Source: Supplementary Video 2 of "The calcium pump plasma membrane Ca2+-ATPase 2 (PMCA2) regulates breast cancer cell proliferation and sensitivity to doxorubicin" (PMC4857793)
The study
The authors use siRNA to lower PMCA2, a pump that moves calcium out of the cell across the plasma membrane, in the human basal-like breast cancer cell line MDA-MB-231. They compare these cells with cells given non-targeting control siRNA, with or without a low-dose pulse of the chemotherapy drug doxorubicin (20 nM for 24 h).

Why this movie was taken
It is one of two movies cited for the look of the cells in the silencing experiment. The file caption does not name the treatment; this may be the PMCA2 siRNA condition, but that is unsure, as is whether doxorubicin was given. It shows one field of cultured cells in greyscale transmitted light, probably from the IncuCyte ZOOM imager used in the study, with no fluorescent marker. The printed clock runs from day 0, 0:00 to day 4, 2:45 over about 130 frames, so on average roughly 46 min apart. What time zero corresponds to is not stated. Scale bar 300 µm.

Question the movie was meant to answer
How do the number, shape and condition of the cells compare over time, and are there visible signs of cell death or not?

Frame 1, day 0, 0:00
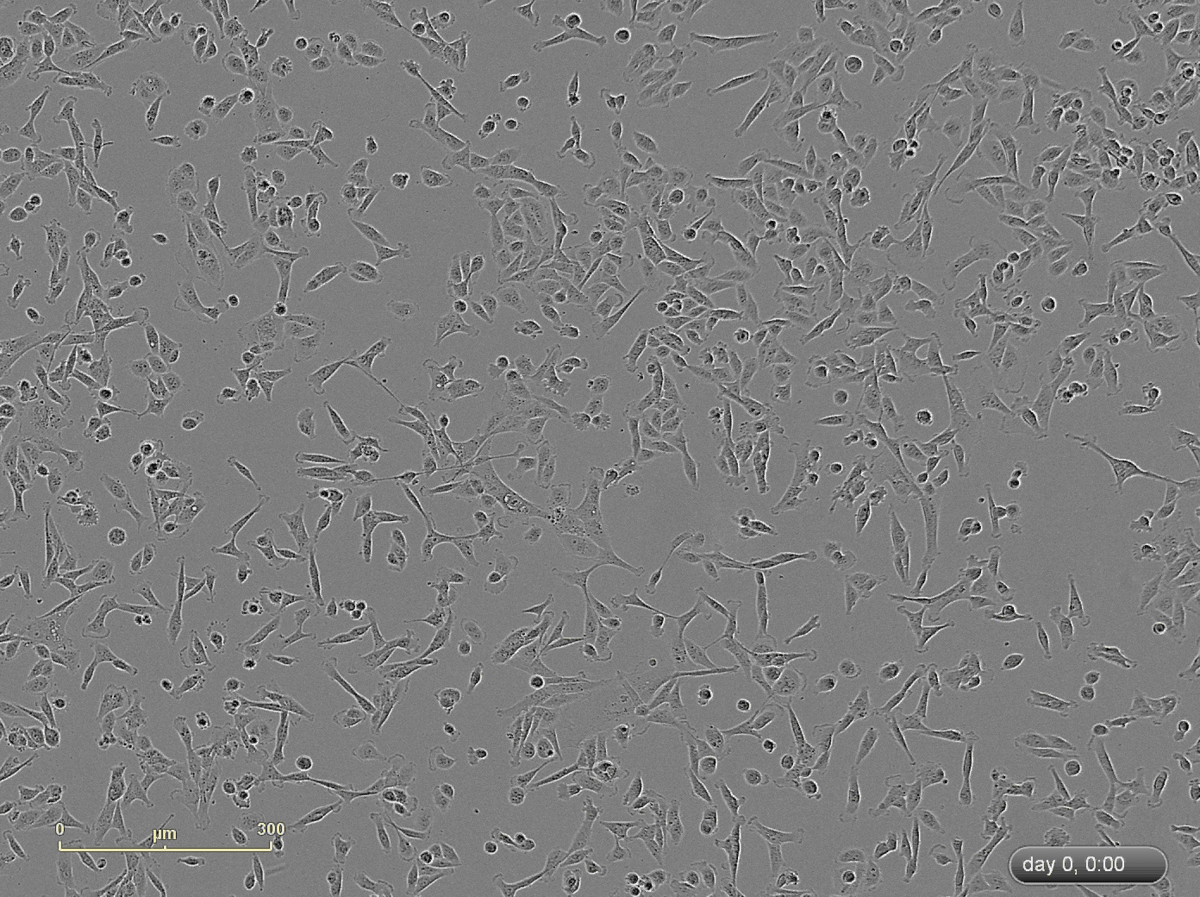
These are MDA-MB-231 cells, a human basal-like breast cancer line that makes little E-cadherin and so tends to grow as loosely joined, motile, mesenchymal-looking cells rather than tight epithelial sheets. Like all cells, they keep resting cytosolic calcium near 100 nM against millimolar levels outside. PMCA pumps help by spending ATP to push calcium out, alongside uptake into the endoplasmic reticulum. Silencing PMCA2 could prolong or enlarge calcium signals, which might alter proliferation or, if mitochondria overload, favour death. Low-dose doxorubicin, if given, would add topoisomerase II-linked DNA damage, which can arrest cells without killing them at once. Neither calcium nor PMCA2 is visible here, so the movie reports only the outcome.

At time zero the culture is well attached and subconfluent, with open substrate left for growth. Most cells are spread as spindles or polygons, and some extend long processes or broad, thin lamellae, showing working adhesions and cytoskeleton. Scattered among them are compact, rounded cells, some in pairs. They could be in mitosis, just divided, weakly attached or dying, and one frame cannot separate these. A few knobbly clusters may be blebbing cells, but widespread death is not evident. What the rounded cells do next, whether they respread as daughters or fragment, will be telling.

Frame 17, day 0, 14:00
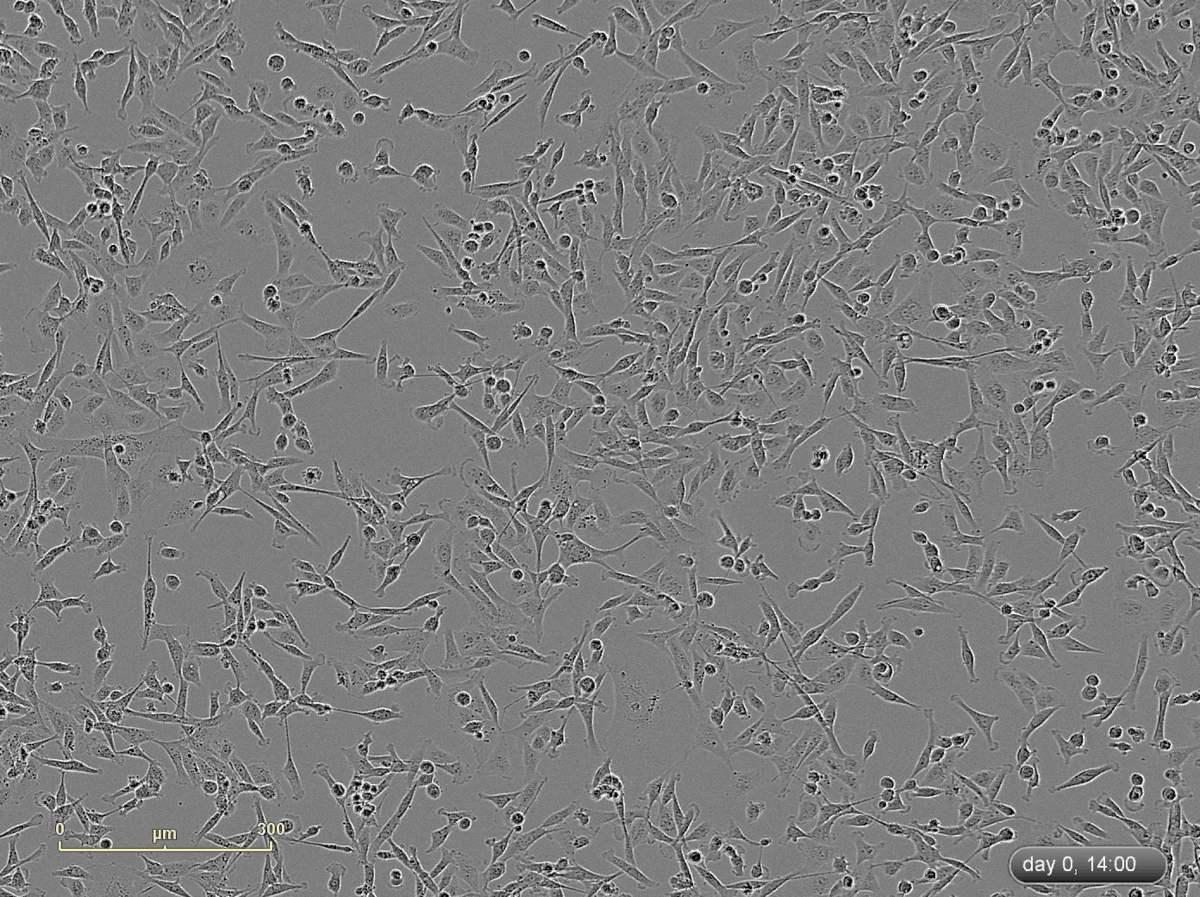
The cells are still migrating actively and the population is probably growing. Open patches have shifted, and more of the substrate is covered, especially in the centre and upper right, where spindle cells now lie closer together and partly side by side. Crawling alone can redistribute cells, but the fuller field fits added divisions: in other work this line doubles in roughly a day or a little longer, so a modest rise in 14 hours is expected. Elongated bodies with long processes suggest that actin-driven protrusion and adhesion turnover remain intact.

Rounded cells persist, singly, in pairs and in small groups, without taking over the culture. Some pairs are probably new daughters, while knobbly, lobed cells may be blebbing and dying; individual fates cannot be traced across these gaps. Any death is scattered and not outpacing growth. A few very broad, flat, granular cells stand out, perhaps polyploid or stressed, but such cells also occur in untreated MDA-MB-231 cultures, so they do not reveal the treatment.

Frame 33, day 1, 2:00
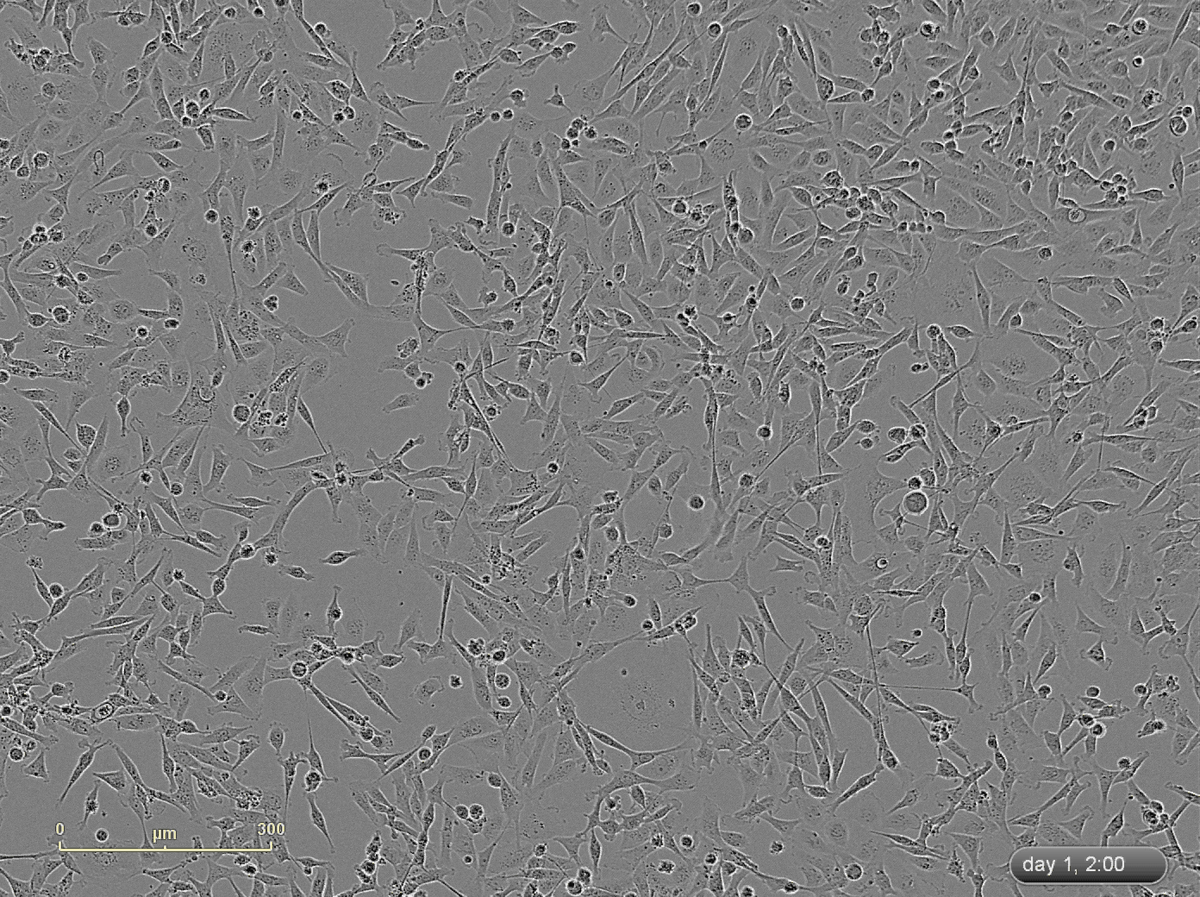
The culture keeps filling in at a steady pace, with proliferation probably outpacing loss. Spindle and polygonal cells now occupy much of the formerly open substrate, notably on the right, though gaps remain left of centre. Because coverage rises across most of the field, migration alone is a less likely explanation, although cells could also enter from outside or simply spread wider.

Rounded cells remain a scattered minority rather than accumulating, as expected if many round up for mitosis and respread, while some knobbly clusters may be dying. One round cell on the right is clearly larger than its neighbours, perhaps a polyploid cell entering mitosis or one swelling before death.

The giant flat cell below centre has stayed attached in almost the same place for these 12 hours, with no visible division, while neighbours move around its margin. That suggests stable adhesion and perhaps a polyploid or senescent-like state, which shape alone cannot establish. There is still no wave of death.

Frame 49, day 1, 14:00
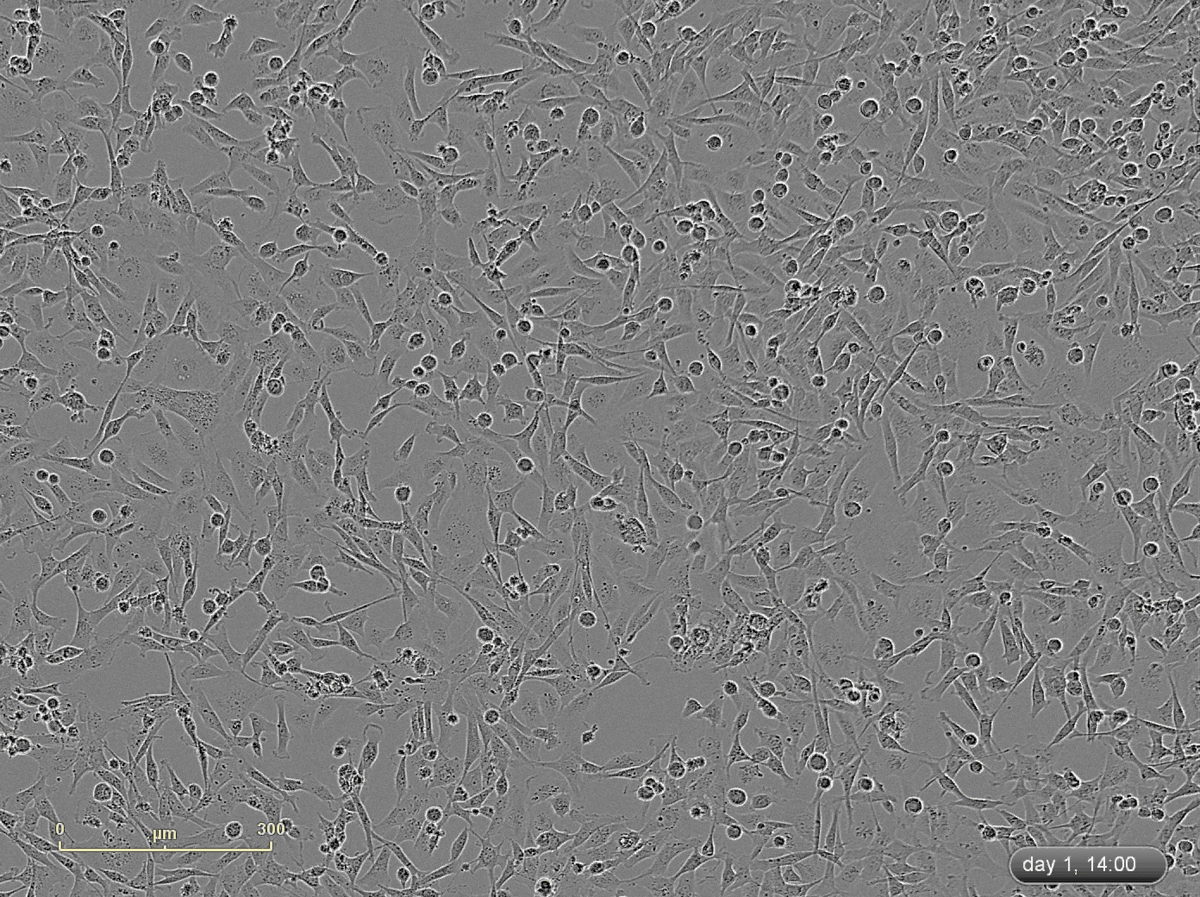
More cells are now rounded at once, while the attached population keeps migrating and filling gaps, including much of the space left of centre. Clean round cells roughly double over the interval, already clearly up by 8:00, and the rise is largest on the upper right. That suits mitotic rounding, in which cells loosen adhesions and stiffen their cortex. A denser culture supplies more dividing cells, but slower passage through mitosis or weaker attachment could also raise the count; without DNA or death markers the movie cannot choose.

The large round cell noted on the right is gone by 2:45, when two smaller rounded bodies lie in its place. A broad cell flattens there by 4:15. It therefore probably divided after roughly an hour or two of rounding, though neighbours moving in could mimic this.

The giant flat cell below centre probably died. It is still spread over about 200 µm at 9:30 but has vanished by 10:15, when a lobed, granular mass about 45 µm across appears at its upper margin; loose beads surround that mass by 11:00. Sudden loss of adhesion followed by blebbing fits apoptosis, so great size did not protect it. A second lobed mass formed just beside it by 9:30, and both persist at 14:00 as the clusters right of and below centre. Most other cells remain spread, with no general detachment.

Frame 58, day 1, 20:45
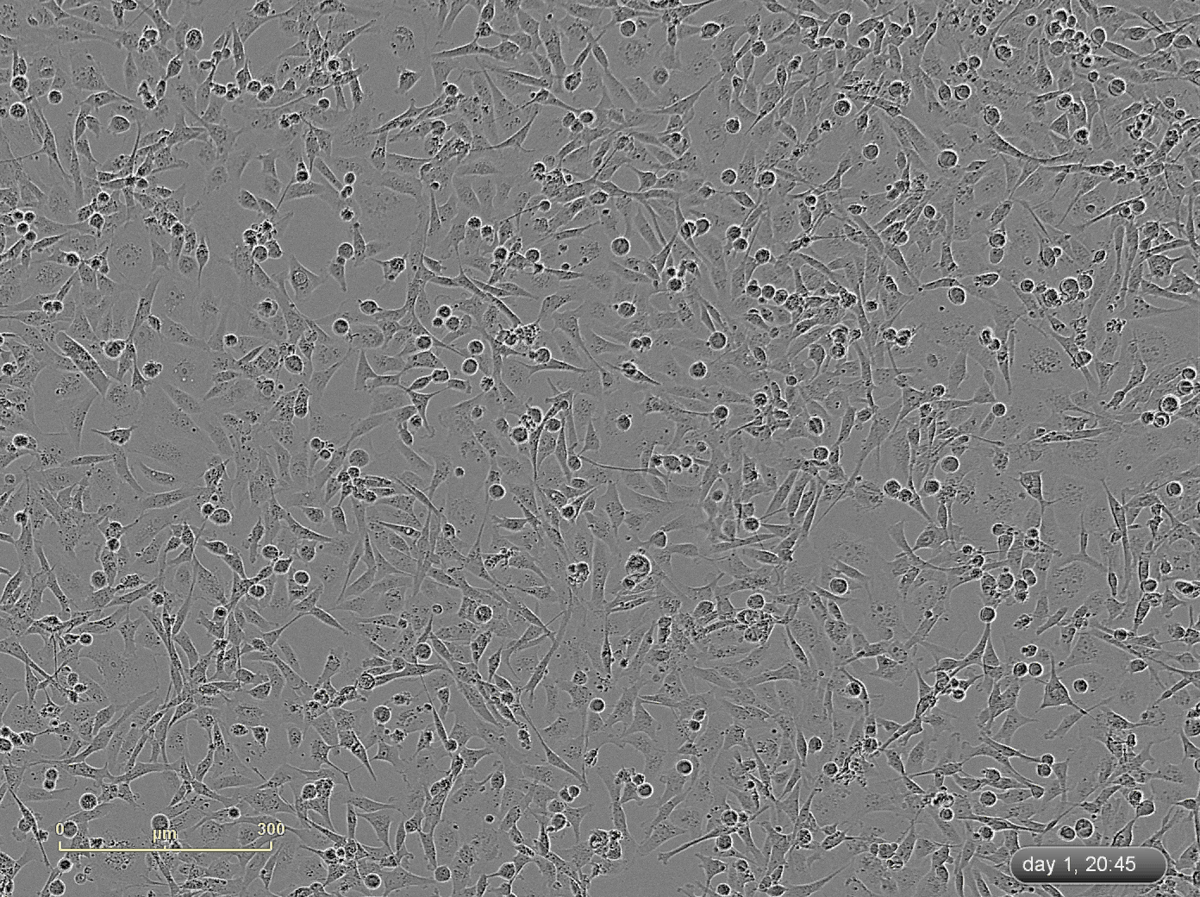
The culture is still turning over, with proliferation probably ahead of loss. Rounded cells are now common across nearly the whole field, the left side included, so the rise noted at 14:00 has spread and is not a local flare. Smooth round cells, some in close pairs, change places from one time point to the next while spread cells keep filling in. That fits cells entering and leaving mitosis better than steady detachment, though few can be followed through to respreading.

Death continues in patches. A granular, lobed cluster below and right of centre stays put throughout, probably dying cells or fragments still stuck to neighbours. Farther toward the lower right, another cluster, distinct by 18:30, looks finely lobed by 20:45, suggesting apoptotic blebbing and fragmentation. Neither patch has visibly set off death in surrounding cells.

The remaining gaps close slowly, and some hold very thin, broad cells, so earlier notes probably overstated how much substrate was truly empty.

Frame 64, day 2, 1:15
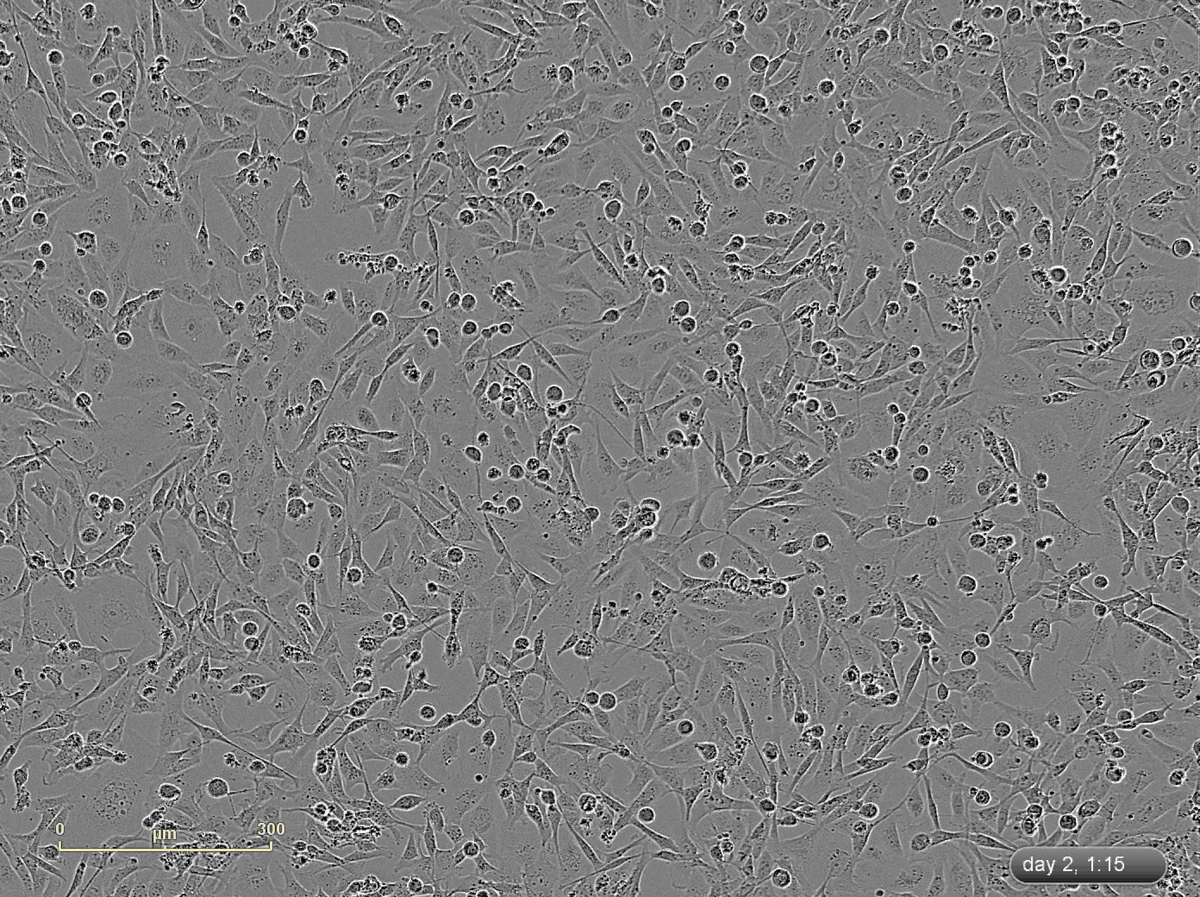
Apoptosis-like fragmentation is becoming easier to see, although most cells stay spread and death remains patchy. Just right of the upper centre, where several cells are rounded at 22:15, a finely lobed mass appears by 23:00 and persists, still granular, at 1:15. Another beaded cluster has appeared left of the upper centre. In apoptosis, caspases activate ROCK1, and actomyosin contraction then drives blebbing and breakup within hours. That fits these shapes, but no marker confirms it, and calcium overload and DNA damage cannot be told apart as triggers.

Smooth round cells remain common, with no clear net rise over these 4.5 hours. The earlier leaning toward mitosis now needs tempering, because some rounded cells may be on their way to death.

Spindle cells keep migrating and coverage changes little. Near the right side, a very broad cell with granular cytoplasm stays attached and undivided throughout, so it remains viable-looking and possibly polyploid or senescent-like.

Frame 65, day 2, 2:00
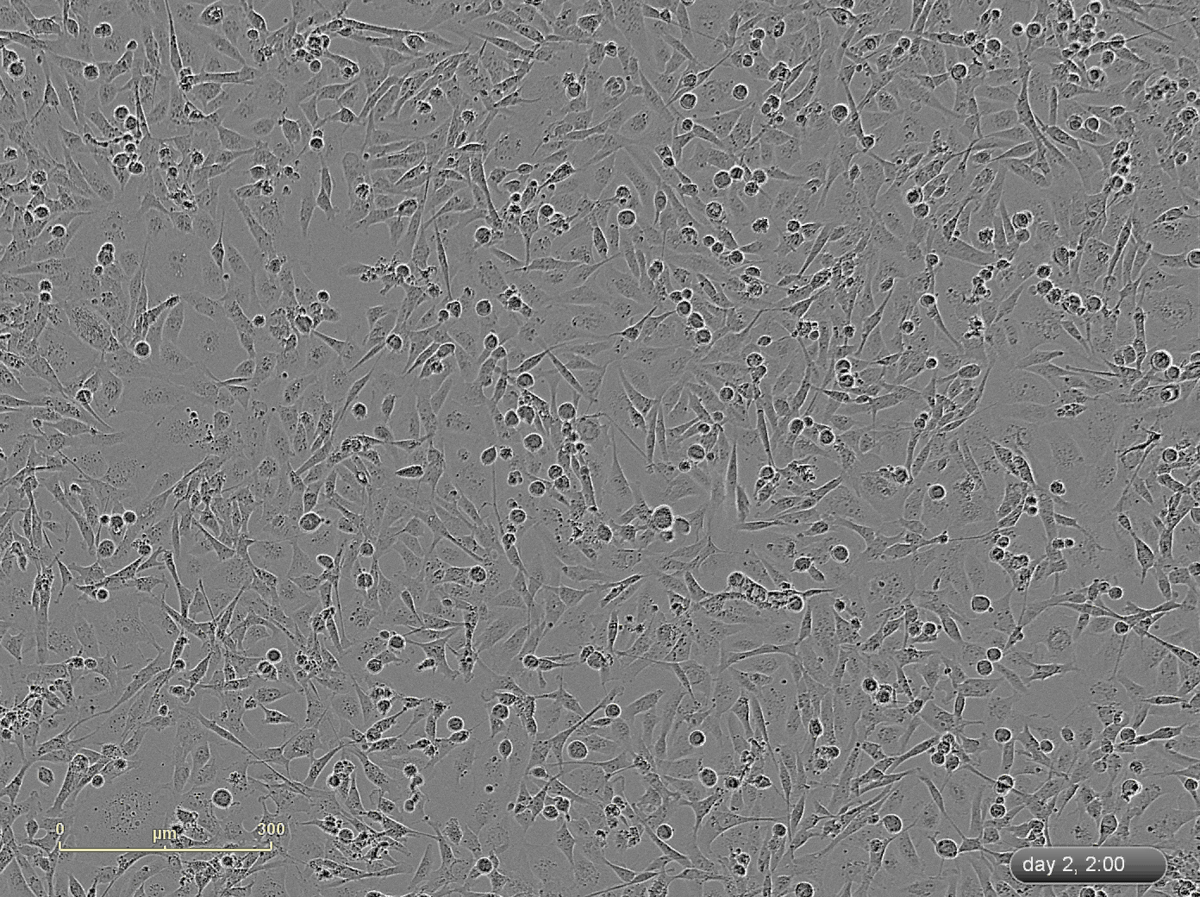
Turnover continues with no burst of either division or death over these 45 minutes. Most cells stay spread, and many of the same smooth round cells on the right remain rounded. That duration fits ordinary mitosis, but also mitotic delay or early death. The whole field, including stationary clusters, jumps together by about 30 µm here as the stage resettles, so only changes relative to neighbours count as cell behaviour.

Dying cells probably account for the clearest local changes. Toward the right, a granular, tapered cell with a round knob at one end becomes slightly shorter and lumpier, consistent with loss of adhesion and actomyosin-driven blebbing, although that may yet reverse. Above it and nearer the centre, a loose beaded mass is more compact, and the beaded string left of the upper centre is shorter, so fragments seem to be clumping or being pulled together by neighbours.

The very broad cell at the right stays attached and undivided. Coverage shows no clear change.

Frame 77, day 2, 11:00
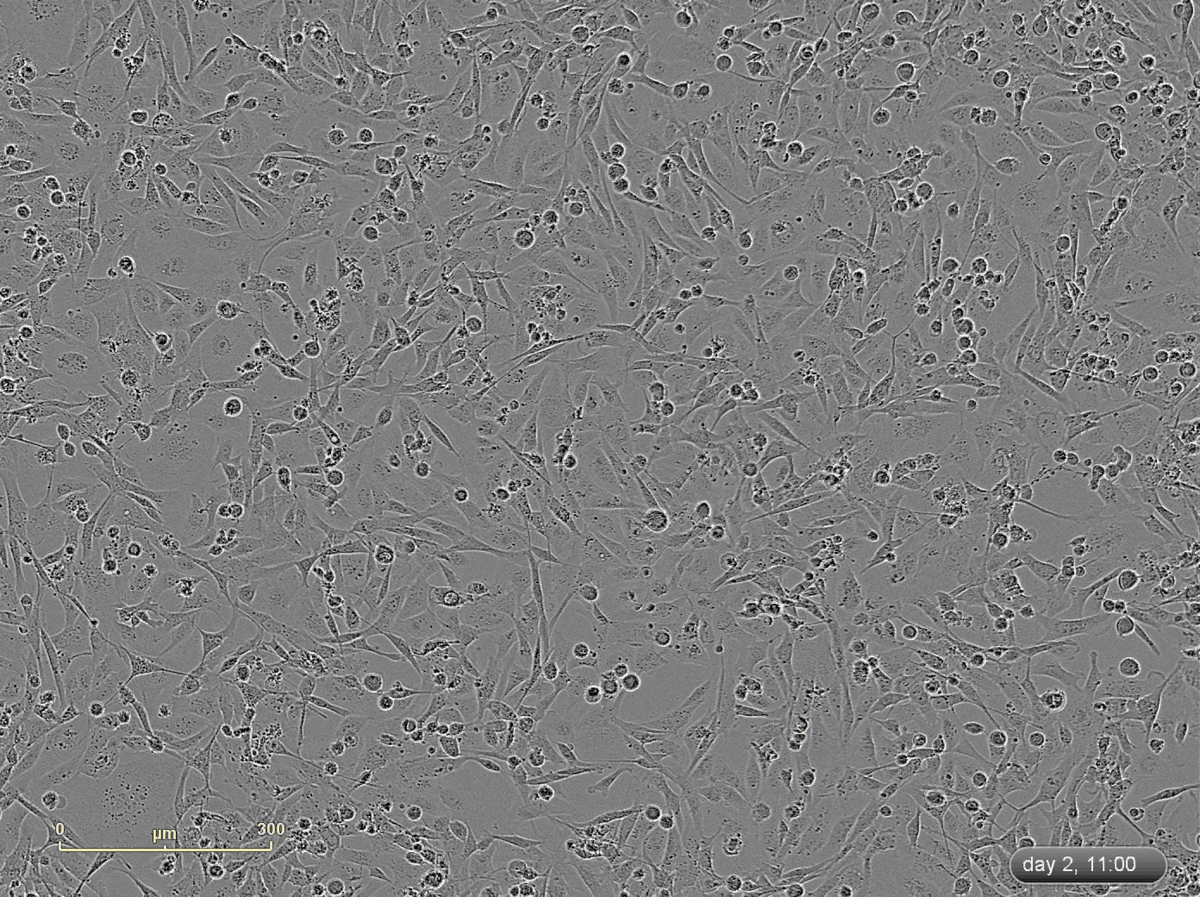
Growth has stalled while cell remnants build up slowly. Over these nine hours more granular, lobed masses are scattered through the field, including the upper left and lower right where spindle cells dominated. The change is gradual, with no synchronised wave, suggesting cells reach a death threshold individually. Blebbing and fragmentation suit apoptosis, and in culture such remnants can linger without phagocytes to clear them, so clusters partly record past deaths. Coverage no longer clearly rises and the number of clean round cells is about the same as at 2:00, so the earlier view that proliferation outpaces loss is not supported here.

Toward the lower right, two unusually large round cells are present by 8:00. One is still a single sphere at 11:00; the other stays round to 10:15 and then probably becomes lobed. Ordinary mitosis usually takes about an hour, so this could be delayed mitosis in polyploid cells or pre-death rounding. Above them, a sphere about 33 µm across stands at 9:30 and is still round at 10:15, but by 11:00 it has given way to several smooth, dumbbell-like round bodies. A polyploid cell cleaving in more than one plane could do this; the thin beaded strand alongside probably belongs to a smaller dying neighbour.

A giant flat cell at the lower left stays attached and undivided, and most spindle cells remain spread.

